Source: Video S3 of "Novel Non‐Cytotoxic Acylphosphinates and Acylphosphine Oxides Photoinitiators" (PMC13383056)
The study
The authors design and synthesise photoinitiators (molecules that form radicals under light and start polymerization) built on DPO or DOPO phosphorus groups. They compare their photochemistry and polymerization, and test one of them, TMO-DOPO, on living cells against the commercial photoinitiator TPO.

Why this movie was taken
It belongs to the cell test. Mouse C3H10 T1/2 mesenchymal stem cells in culture, treated with 50 µM TMO-DOPO (the text assigns Videos S3 and S4 to this compound, S1 and S2 to TPO; how S3 differs from S4 is not stated). The compound is tested in its neat, unreacted form. Label-free holographic phase imaging (HoloMonitor M4), no fluorescent marker; the grey scale, in µm, runs from 0 (black) to 9.4 (white). Single panel. The printed clock runs from 0:00 to 20:00 hrs over 41 frames, about 30 min apart if evenly spaced; the text says 18 h of monitoring. When the compound was added relative to 0:00 is not stated. Scale bar 300 µm.

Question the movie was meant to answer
How do the shape, movement and number of the cells behave over time in the presence of this compound?

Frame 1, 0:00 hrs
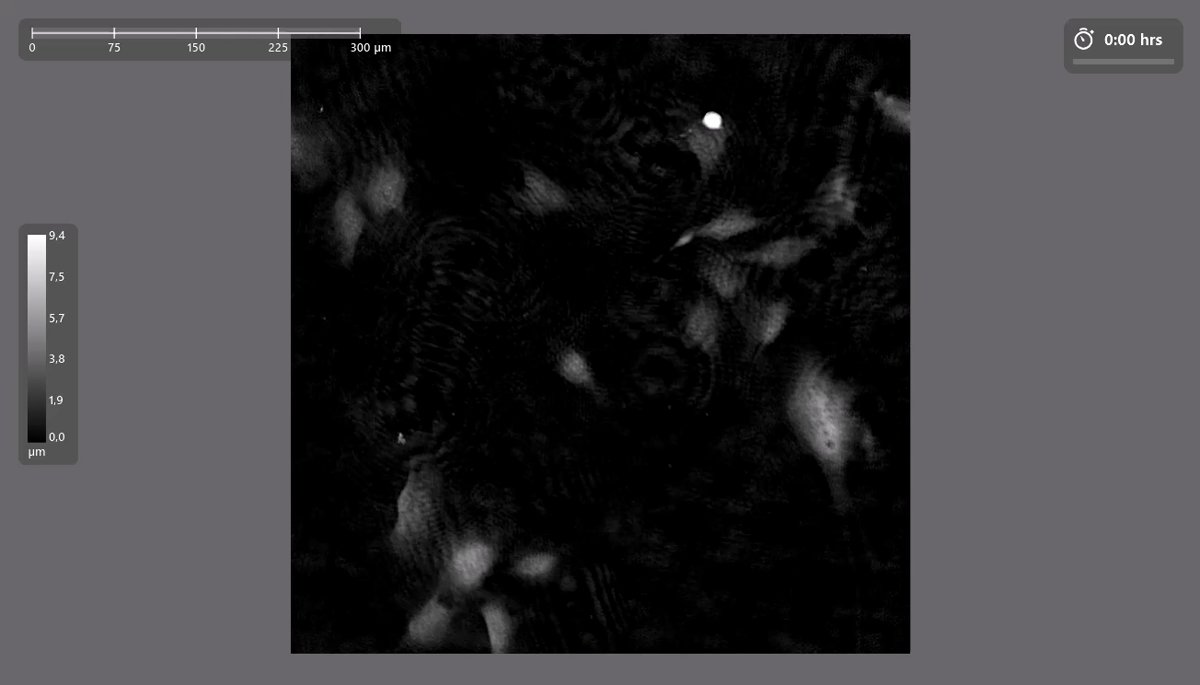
These are C3H10 T1/2 cells, a mouse mesenchymal stem cell line that normally attaches to the dish through integrin adhesions, spreads by actin-driven protrusion, crawls, and rounds up to divide. Holographic phase imaging has no label here: brightness reports how much a cell delays light, so it rises with both thickness and protein-rich dry mass, and very thin lamellae can sink into the background.

The experiment asks whether intact TMO-DOPO at 50 µM disturbs these behaviours. A photoinitiator that stays unreacted in a cured material could leach out and reach cells, perhaps entering membranes or stressing metabolism. Harm would probably show as retraction, stalled movement, blebbing or detachment, and tolerance as continued crawling and division.

At 0:00 the culture is sparse, with roughly 15 to 20 cells, and most are adherent: they are low, spindle-shaped or polygonal, some with tapered tails, as expected for fibroblast-like cells. One much larger cell carries a long tail and small dark spots, possibly vacuoles or nucleoli. A single compact body about 16 µm across saturates the scale beside a flat cell; it could be a cell in mitosis, a dying cell or a loosely attached one, and only later frames can decide. With exposure time unknown, this is not necessarily an untreated baseline.

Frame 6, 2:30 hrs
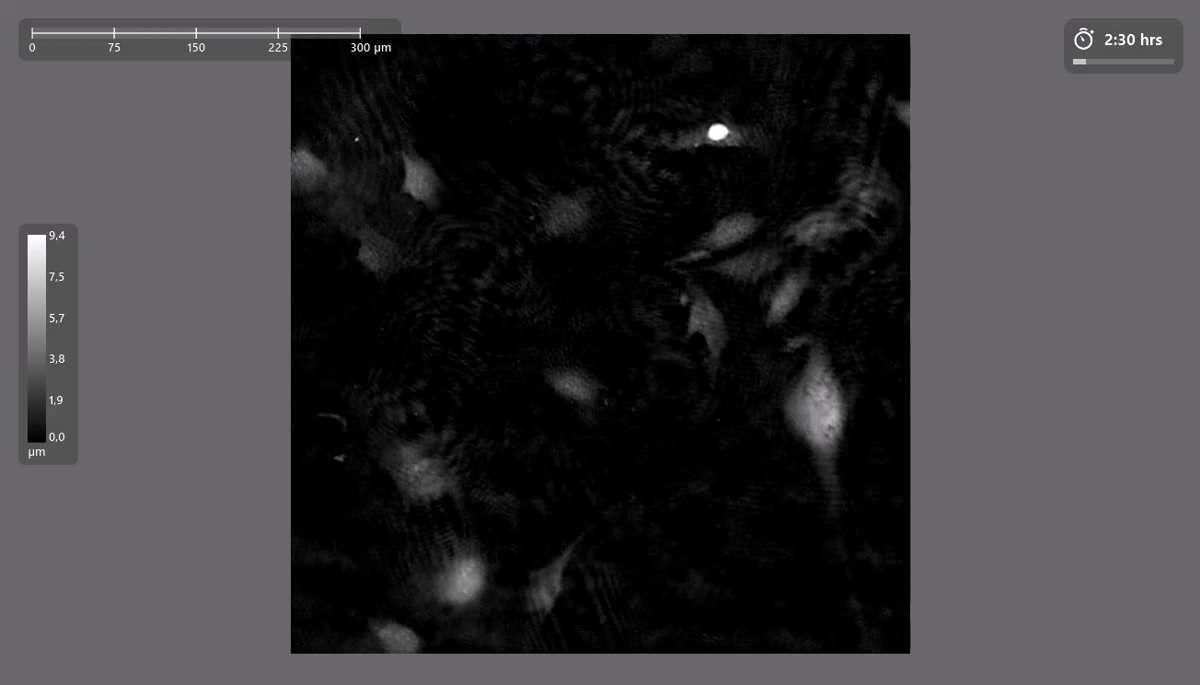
The cells are still adherent and motile, so their adhesions and actin machinery are working in TMO-DOPO over these 2.5 h. Two neighbours near the upper left move apart, each crawling roughly 30 to 40 µm, while a small oval cell near the lower edge draws out into a tapered shape with a long process, a sign of renewed polarity. Below it, one cell has left the field, which is migration rather than loss.

The large cell gathers into a narrower, thicker body ahead of a thin tail. By 2:30 the opposite end has drawn to a taper too, so the cell is becoming bipolar; myosin contraction may be pulling in its sides. No lasting lamella shows which end leads, and the cell barely moves.

The compact body stays dense and undivided throughout, whereas mitotic rounding in mammalian cells usually lasts about an hour. It shifts with the flat cell that reorients around it, so a dead or loosely attached cell carried by this neighbour now seems likelier, though mitotic arrest remains possible. No division is visible yet.

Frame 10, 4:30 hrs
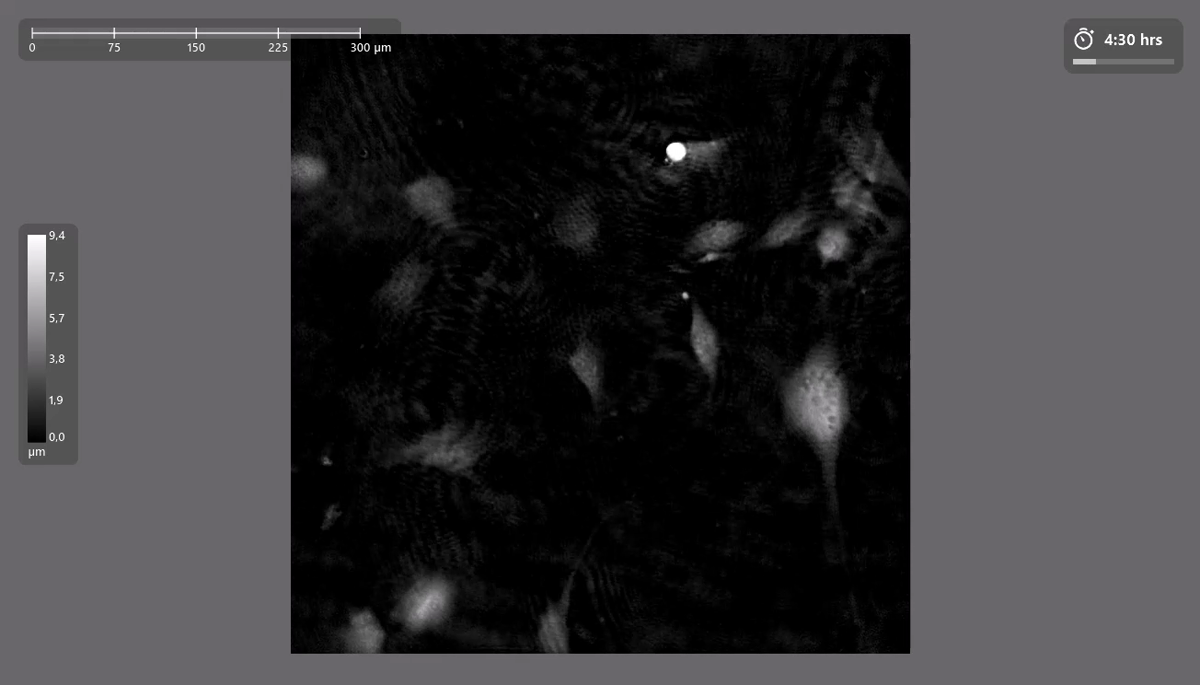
Most cells keep crawling and changing polarity, so adhesion turnover and actomyosin contraction still work at 4:30. One spindle cell in the right-hand cluster travels about 60 µm toward its neighbours, then shortens into a compact, optically thicker body in the last half hour. This could be the start of mitotic rounding or only retraction; two daughters would settle it.

The cell below that cluster narrows into a spindle and pulls away from a small dense dot, probably a membrane fragment left by its tail. The lower-edge cell heads out of the field, trailing a long, thin process.

The large cell extends its tapered end, opposite the tail, until about 3:30 and then shortens it again, so it tests a second direction without net movement. The cell's dark spots are clearer, fitting vacuoles, though a compound effect cannot be inferred.

The saturated body becomes rounder and shifts about 40 µm with its flat partner, still undivided, which further supports passive carriage.

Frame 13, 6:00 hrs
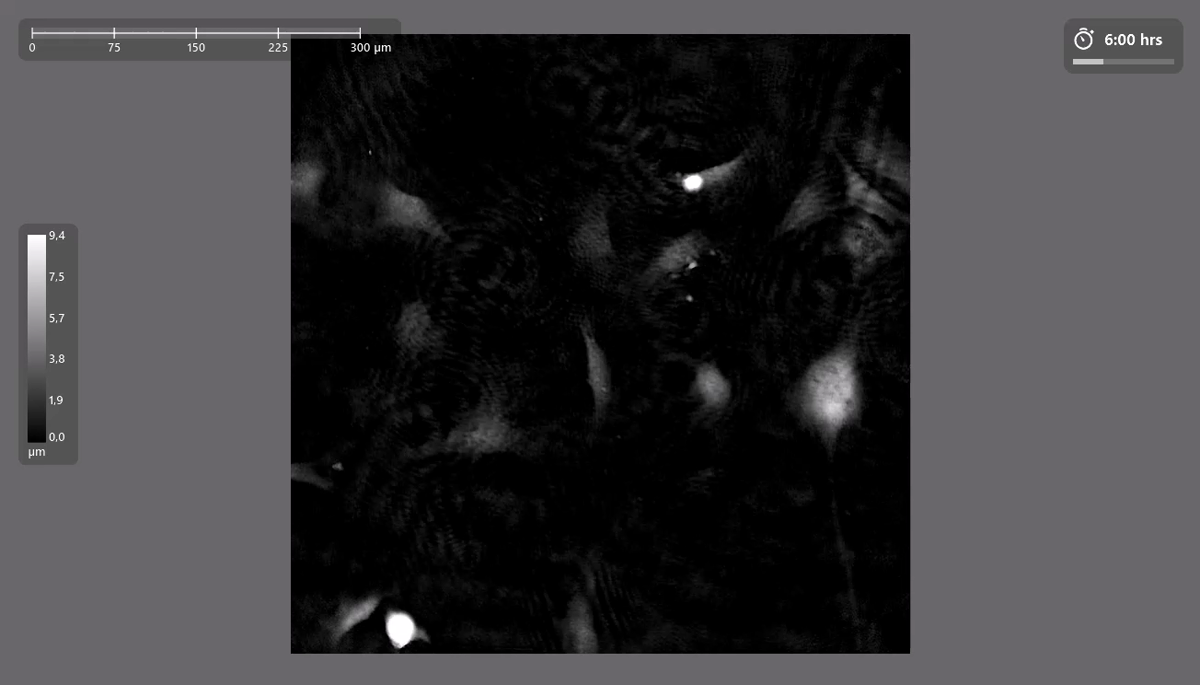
One of the two cells in the lower-left corner has abruptly rounded up, probably for mitosis, making it the best division candidate so far. It is still low at 5:30, but by 6:00 it saturates the scale as a body about 25 to 30 µm across with a short point still attached. In mitotic rounding, Cdk1 signalling weakens adhesions while cortical myosin and osmotic pressure make the cell spherical. Acute detachment or death could look the same, so two daughters are needed. Its neighbour stays attached and elongates.

The compact cell in the right-hand cluster instead flattens and fades over the 1.5 h without dividing, so its earlier thickening was a reversible retraction.

Migration continues: the cell below that cluster moves about 40 µm, then shortens, while its dense dot stays behind, supporting shed material. The large cell's tail thins as its body shifts little. The older saturated body moves about 30 µm beside its elongating partner, undivided after 6 h.

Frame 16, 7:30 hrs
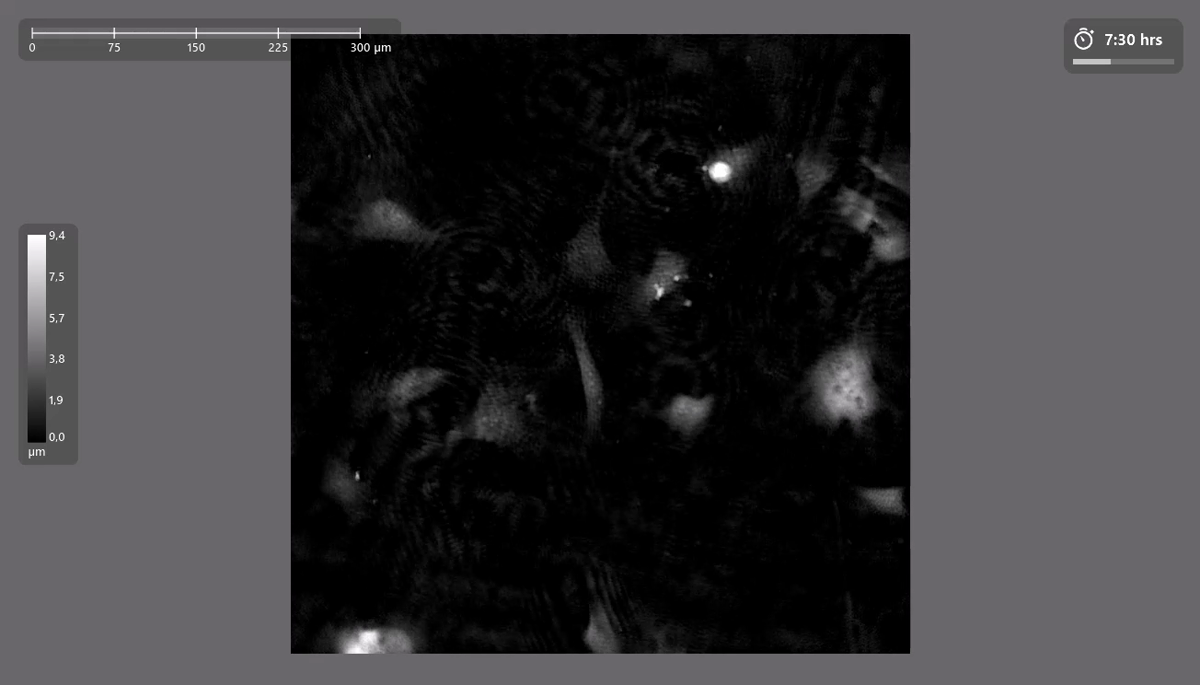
The rounded lower-left cell probably entered mitosis, because it stays optically dense, becomes two-lobed by 6:30, and flatter, fainter material spreads beside a dense, lumpy body at 7:00 and 7:30. That order fits cleavage followed by daughters rebuilding adhesions. However, the neighbour also seems to round up by 6:30, and both cells are cut by the field edge, so two separate daughters cannot be confirmed and blebbing or death remains possible.

The large cell retracts its tapered rear and becomes broader and less dense at its peak, leaving a faint strand that is probably a retraction fibre. Myosin contraction and local adhesion release probably drive this, although the body moves little. Its vacuole-like spots stay prominent.

Elsewhere crawling continues: a faint left-side cell elongates and travels about 50 µm, and other cells enter from both side edges. Arrivals like these mean that the cell count alone cannot measure proliferation. The older saturated body stays undivided as its flat partner shortens.

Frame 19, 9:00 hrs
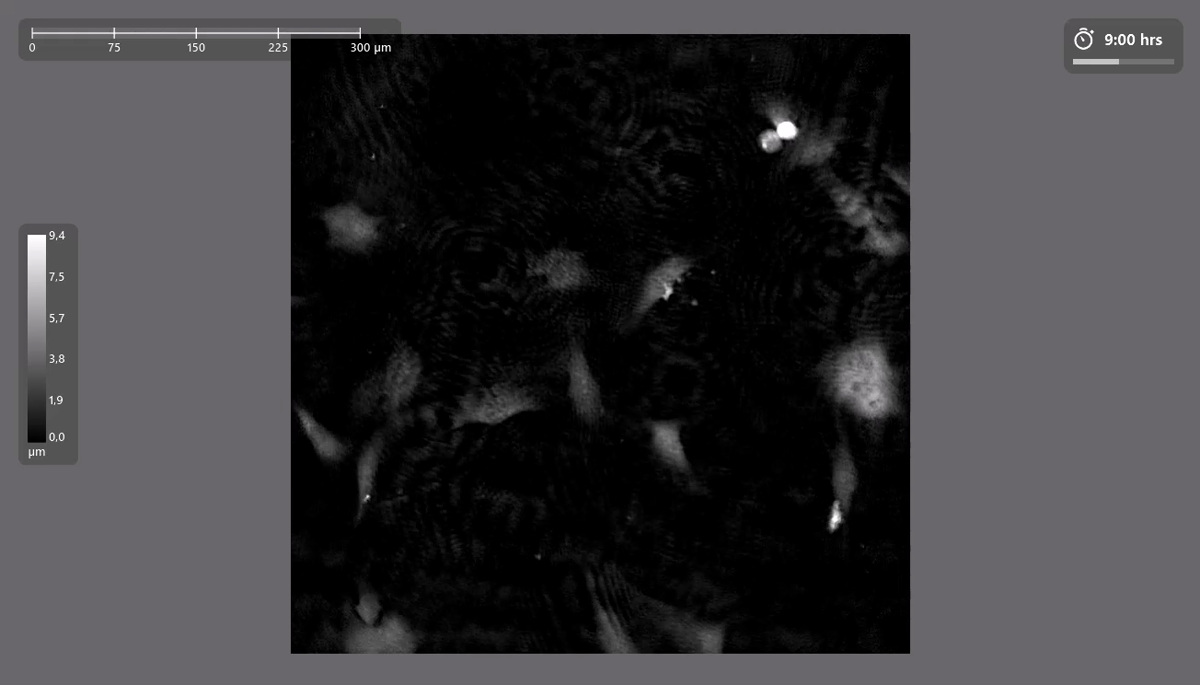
The flat partner of the old saturated body has probably rounded up. Its spread sheet is gone at 8:00, replaced by one saturated mass about 28 µm across, larger than the body alone. By 9:00, having shifted about 70 µm in total, the pair resolves into one saturated and one dimmer body, each near 20 µm, with faint flat material beside them. This could be mitosis next to the carried body, with daughters re-spreading, but detachment with blebbing fits too; unequal density and the pre-existing body prevent calling two daughters.

The lower-left cells lose their density by 8:30 and flatten into a broad cell and a smaller tapered one. Rebuilding adhesions argues against death there and favours completed mitosis, though cleavage was not resolved.

Elsewhere motility persists. One cell crawls in from the right side and stretches into a spindle with a dense, possibly shed, fragment at its tail; another enters from the left, and the granule-bearing central cell elongates. The large cell stays broad, and its spots become less distinct.

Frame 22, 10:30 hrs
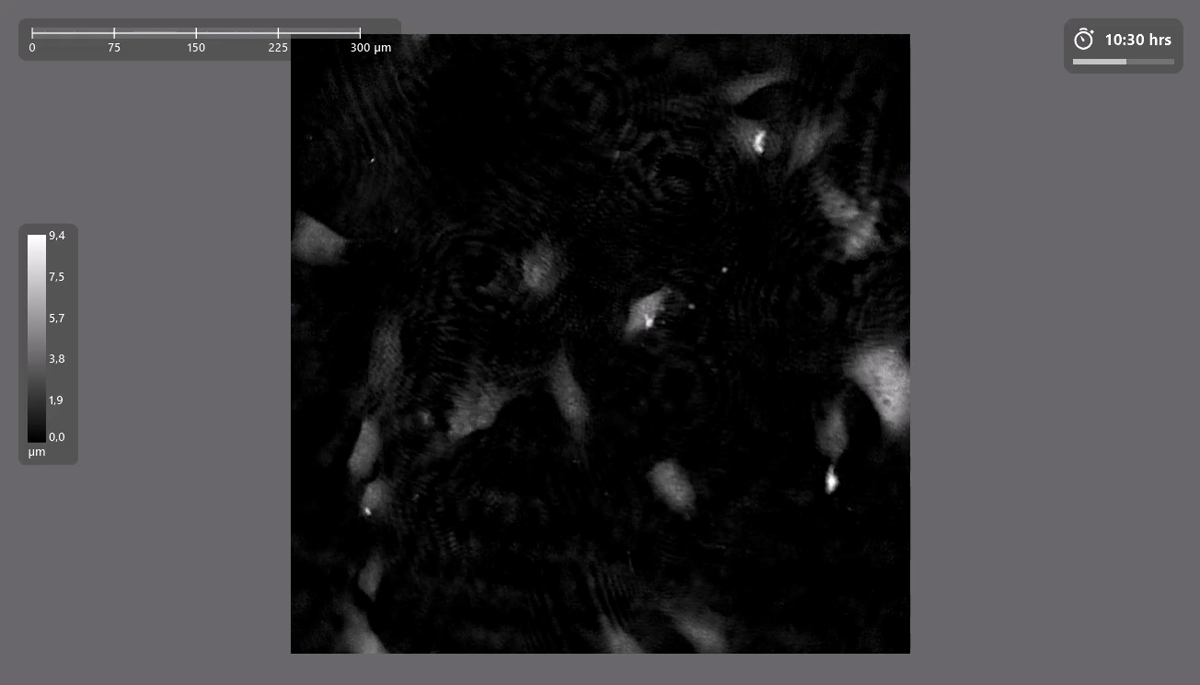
The flat partner of the old dense body has probably divided, so the rounding seen at 8:00 ends in recovered adhesion rather than failure. One flat cell accompanied the body before; from 9:30 two spread beside it, one forming a sheet under the body and the other elongating just above. The upper one grows out of the rounded mass itself, and no cell approaches from outside. Cleavage was hidden by the body, so this stays probable.

The old body merges with the dimmer one at 9:30, then dims to a pale disc with a dense crescent by 10:30. It may be losing dry mass, as a lysing or engulfed corpse would, though phase-reconstruction error could also make a crescent.

Migration is brisk elsewhere. The large cell, long nearly stationary, shifts toward the right edge and is now partly outside the field. The spindle cell below it moves about 40 µm and shortens, towing its dense fragment, so this is still tethered rather than shed. The central cell keeps its dense granule but leaves small dots behind.

The presumed lower-left daughters separate as one crawls upward. Persistent motility argues against acute, general toxicity by 10:30.

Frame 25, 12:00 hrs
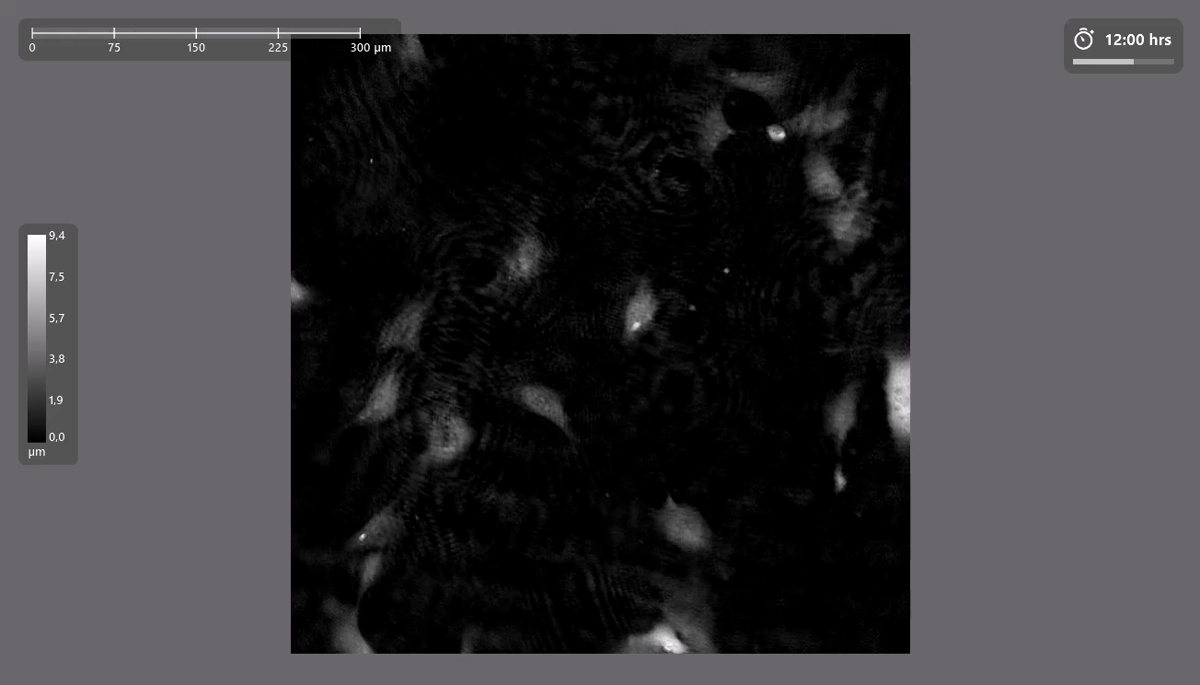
The wedge-shaped cell at the left edge probably passes through mitosis. Flat at 10:30, it rounds up and saturates by 11:00 with a thin retraction fibre still anchored, stays dense at 11:30, then is dimmer by 12:00. Rounding and recovery in about an hour fit mitosis better than death, but the edge hides any cleavage and the cell may simply be leaving. Another dense, lumpy cell appears at the lower edge from 11:30, newly rounding or just arriving.

The two cells flanking the old dense body, its presumed daughters-by-association, spread and draw apart, leaving a free body about 12 to 15 µm across. It no longer saturates throughout, and its thickness summed over its area is only about a third of that at 0:00. A corpse that has lost content explains this better than a cell arrested in mitosis.

Migration stays active: the oval cell near the lower centre crawls about 40 µm, drawing out a pointed tail, and a left-side spindle cell moves away from its granule-bearing neighbour. The large cell slips further out of the field.

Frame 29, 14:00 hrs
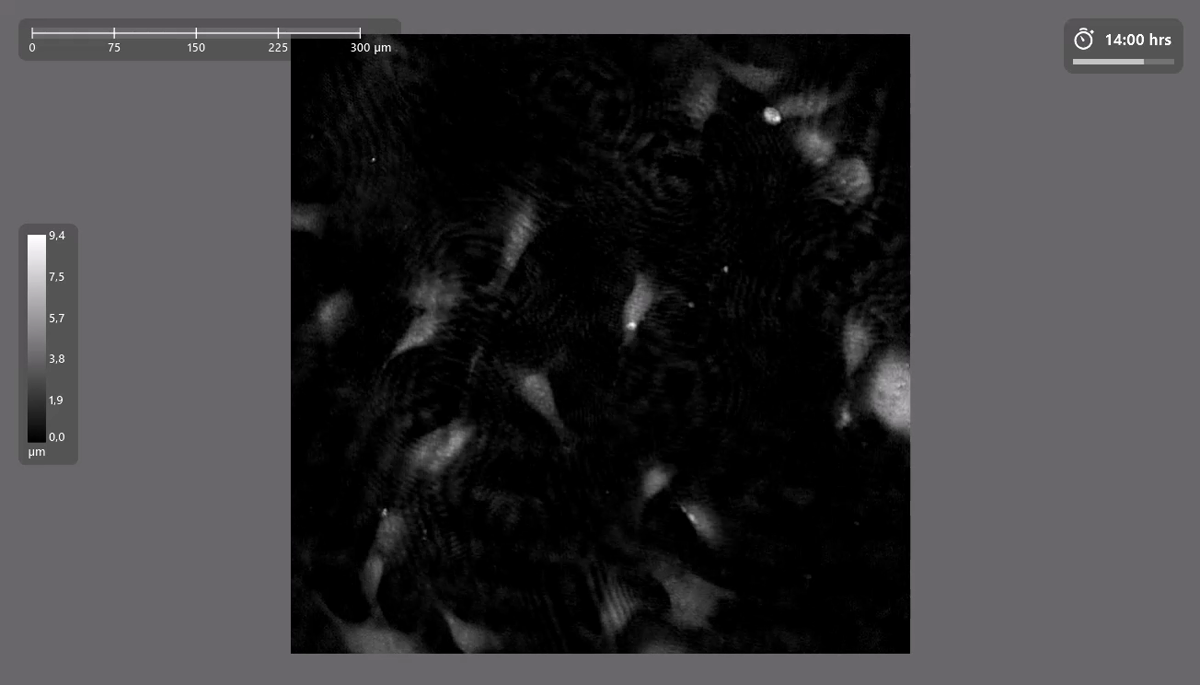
The oval cell near the lower centre divides, giving the first well-resolved cytokinesis in this movie under TMO-DOPO. Spread at 12:00, it is round and saturated by 12:30 with a retraction fibre still anchored, then forms two dense lobes by 13:00. At 13:30 a thin bridge, probably the midbody region, joins the daughters; by 14:00 they are flattening about 50 µm apart. One daughter travels along the former fibre's path, as if guided by its mother's adhesions. The spindle, contractile ring and adhesion recovery therefore all work in this cell.

The dense cell at the lower edge becomes two flatter cells by 13:00, probably another division. The wedge-shaped left-edge cell re-spreads, and a second cell appears at that edge by 14:00, a daughter or an arrival.

The central tailed cell contracts and re-extends without dividing. The large cell moves back into view, while the spindle cell beside it crawls upward, its dense fragment following. The old dense body persists undivided.

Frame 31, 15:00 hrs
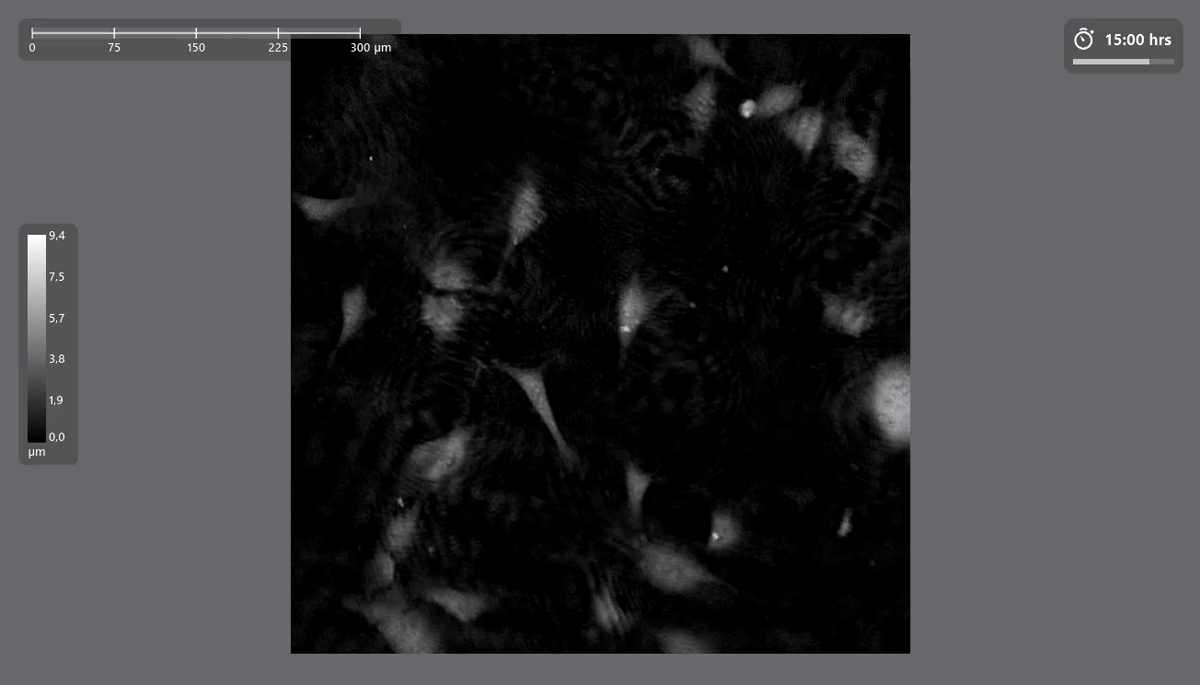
The daughters of the division near the lower centre are re-entering interphase migration. They move from about 50 to 85 µm apart by 15:00, and the upper one draws out a pointed process while its sister stays compact with a dense granule. Persistent separation and renewed polarity favour a completed cytokinesis and show that viable daughters can form in TMO-DOPO.

The spindle cell beside the large cell has lost its dense fragment, so the tether I inferred has broken. The cell shortens and moves up, while the fragment elongates and travels roughly 95 µm the opposite way. It may be drifting, or crawling as a motile cytoplast or very small cell.

Of two touching left-side cells, one pulls in its tail and both become compact, with a cleft between them. This resembles cleavage, but both were already present and neither saturated, so contact-induced retraction is likelier. The central tailed cell stretches to about 95 µm, and the old dense body again shifts with its neighbours, undivided.

